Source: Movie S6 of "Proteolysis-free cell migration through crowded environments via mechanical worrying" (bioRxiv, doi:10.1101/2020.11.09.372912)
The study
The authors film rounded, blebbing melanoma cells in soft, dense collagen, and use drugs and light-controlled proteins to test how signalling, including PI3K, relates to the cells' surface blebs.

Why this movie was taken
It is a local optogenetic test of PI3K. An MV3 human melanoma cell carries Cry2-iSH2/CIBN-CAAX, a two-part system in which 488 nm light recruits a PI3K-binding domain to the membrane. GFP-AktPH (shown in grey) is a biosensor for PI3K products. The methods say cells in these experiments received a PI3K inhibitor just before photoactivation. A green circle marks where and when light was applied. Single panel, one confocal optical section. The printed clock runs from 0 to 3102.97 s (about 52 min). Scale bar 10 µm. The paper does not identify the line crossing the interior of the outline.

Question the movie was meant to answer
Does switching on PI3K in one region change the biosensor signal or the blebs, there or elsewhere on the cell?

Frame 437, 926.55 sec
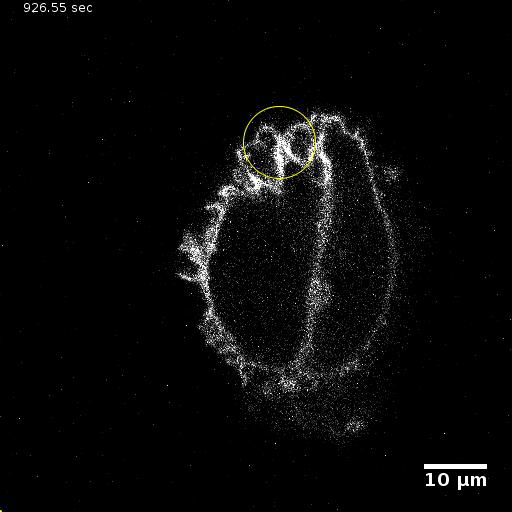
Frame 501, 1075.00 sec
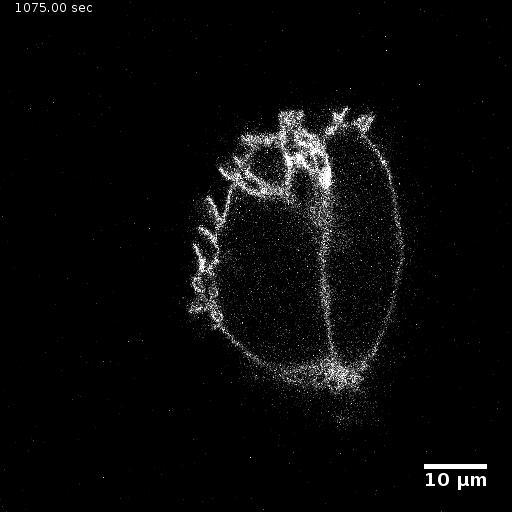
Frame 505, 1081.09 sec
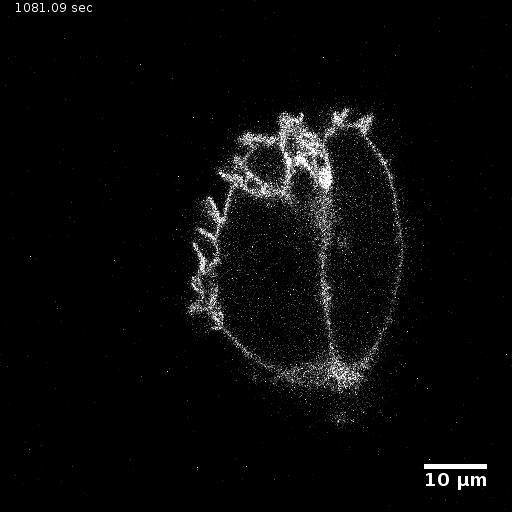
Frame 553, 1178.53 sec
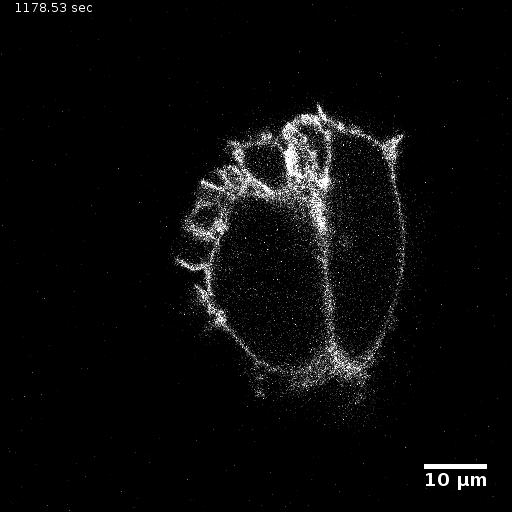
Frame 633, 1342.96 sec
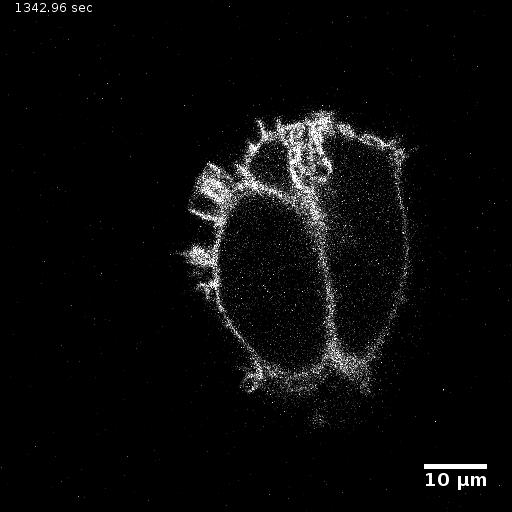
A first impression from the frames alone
Delayed, reversible switch from round blebs to thin spikes and folds, reaching well outside the lit zone. Frames: before light and in early light the surface carries round, closed blebs. From about 818-914 s the unlit flank shows pointed AktPH-bright projections. By 1003-1361 s projections and folds also cover the upper end and the far compartment's upper edge, with few round blebs. Round blebs are again widespread by 1684 s. The change appears roughly 9-10 min after light-on and reverses roughly 10 min after light-off, tracking the low interior AktPH. The notes read the spikes as retraction remnants, but earlier retractions (454-466 s) left thick bands, not long separate spikes. Established: PI3K lipids can activate Rac and drive actin ruffles and filopodia, and cells can switch between blebs and actin-driven protrusions. Inference: accumulated PI3K products may have moved the surface from pressure-driven to actin-driven protrusion, with a slow threshold and beyond the light mark. Some blebs still form in this period, so the switch is partial. The sharper image after the restart near 1075 s exaggerates the spikes but cannot create those seen earlier.

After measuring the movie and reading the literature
Lit melanoma cell swaps blebs for spikes
In one filmed melanoma cell, about ten minutes after light was used to switch on PI3K at one end, round blebs gave way to thin spikes and folds on unlit surface too, and round blebs partly returned after the light went off; the cause was not tested.

The change of surface form is real in this movie; its cause is untested. There is no actin or Rac signal, no light-only control scored for shape, no 3D stack, and only one cell (1 of 1 PI3K-light movie; 0 of 4 other movies opened shows a whole-surface switch).

Before light and in its first minutes the flank and lower end carry round, closed blebs. In 48 shuffled, hand-scored frames, linear projections were present in 0 of 4 before light, 6 of 6 at 1048-1361 s and 0 of 20 from 1909 s; round blebs went from 10-12 to 0-1 and back only to 2-8. Spikes first outnumber blebs at 920 s, about 11 minutes after the circle appears and before the acquisition splice near 1075 s. Automatic lumen counts support the loss and partial return of rings. The automatic spike counter did not show a rise, so the spike counts rest on one scorer.

Some lines are bleb debris: a crumpled knob at frames 373-418 and a wall beside a collapsing bleb near 559. Two tips moved outward, one before and one just after the splice, which debris does not readily explain, though a sheet tilting into the section might. Fan-shaped patches beside lines suggest thin folds cut across; that is inference.

Biosensor inside the left compartment halved during light, was lowest at 1093 s and regained baseline at 1891 s, later overshooting. Bleaching alone cannot do that. Shape lagged on both sides: no spikes at 473 s despite clear depletion, spikes still at 1848 s near baseline. But the flank's own signal did not rise in absolute terms; the rises were in and beside the circle. So a surface-wide increase of PI3K products, which the first reader's explanation needs, is not shown.

Focus is a serious rival: the bottom blurs and the septum profile widens. Steady right-edge width and no interior step at the splice argue against it as the whole cause.

The paper uses this cell for bleb enlargement, shows 'during' panels that end before the spikes, and reports distal bleb size unchanged. Its Rac1 and Tiam1 experiments enlarged blebs, which speaks against a simple Rac route. The nearest paper opened proposes PIP3 as a switch between blebs and lamellipodia in Dictyostelium; light-driven PI3K makes filopodia and lamellipodia in neurons, and light-driven Rac1 replaces a melanoma bleb tip with small lamellipodia. What remains new is the delayed, partly reversible change on unlit surface in this one cell.

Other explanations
1. Section or focus change (about 0.2). For: lower-end blebs blur from about frame 301, bottom mean falls from 15 to 1.4, septum profile widens from 6.0 to 6.9 px then narrows to 5.5; the view jumps at frame 502; a tilting sheet could mimic an advancing tip. Against: spikes precede the jump; the interior does not step there (7.86 to 7.75); right-edge width mostly stays 5.2-5.9 px, 6.1 once; blebs return with no further splice.
2. Collapsed bleb walls or retraction remnants as the main cause (about 0.2). For: the knob at frames 373-418 is crumpled remnant, and a line at 559-571 borders a collapsing bleb; unlit AktPH cells show bright lines between blebs. Against: two outward tip movements; isolated lines; pre-light bleb turnover on this flank leaves rings and patches in the 16 frames viewed.
3. Light damage, drug effect or spontaneous change (about 0.15). For: no light-only control of shape; inhibitor was added just before light; interior overshoots to 27, so something besides simple recovery happens late. Against: onset during light and reversal after it, but that is one cycle in one cell.

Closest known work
Nearest, opened: PMC4552846. Dictyostelium fragments with low PIP3 (PI3K-null, LY294002) bleb more, PTEN-null fragments bleb less; it proposes PIP3 as a candidate switch between lamellipodia and blebs. Same direction; differs in organism, genetic or drug manipulation, and no timed delay or reversal.
PMC3737352 (opened by passage): light-driven PI3K induces filopodia and lamellipodia in neurons. Same kind of actuator and protrusion; no blebbing cell in the passages read.
PMC13364714 (opened by passage): melanoma leader blebs with an EGFR-PI3K-Rac gradient; light-driven Rac1 at the tip makes tiny lamellipodial protrusions and the bleb retracts. Close by cell type; confined single blebs and Rac1, not PI3K.
PMC6413885 (abstract only): signalling networks organise protrusions. PMC3437886, Bergert 2012 (not available): title only.
Left as new: the delayed, partly reversible shape change on unlit surface after local PI3K light in one blebbing melanoma cell.

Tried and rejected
The automatic spike counter gave about 2-5 per frame both before light and in the spike phase, with no rise; it merges neighbouring blebs with spikes, so the linear counts rest on hand scoring alone. Body area depends on threshold and on blebs merging with the outline; not used as evidence of shrinkage. A first script returned nothing. Bleaching alone rejected: the interior recovers and overshoots. Restart-only artefact rejected: spikes precede it. My earlier wording that PI3K products rose over most of the left surface is withdrawn: absolute flank signal did not rise. 'Far outside the lit zone' does not hold for the far compartment's upper edge, which adjoins the circle; the left flank is the remote case. Whether the interior line separates two cells is unsettled.

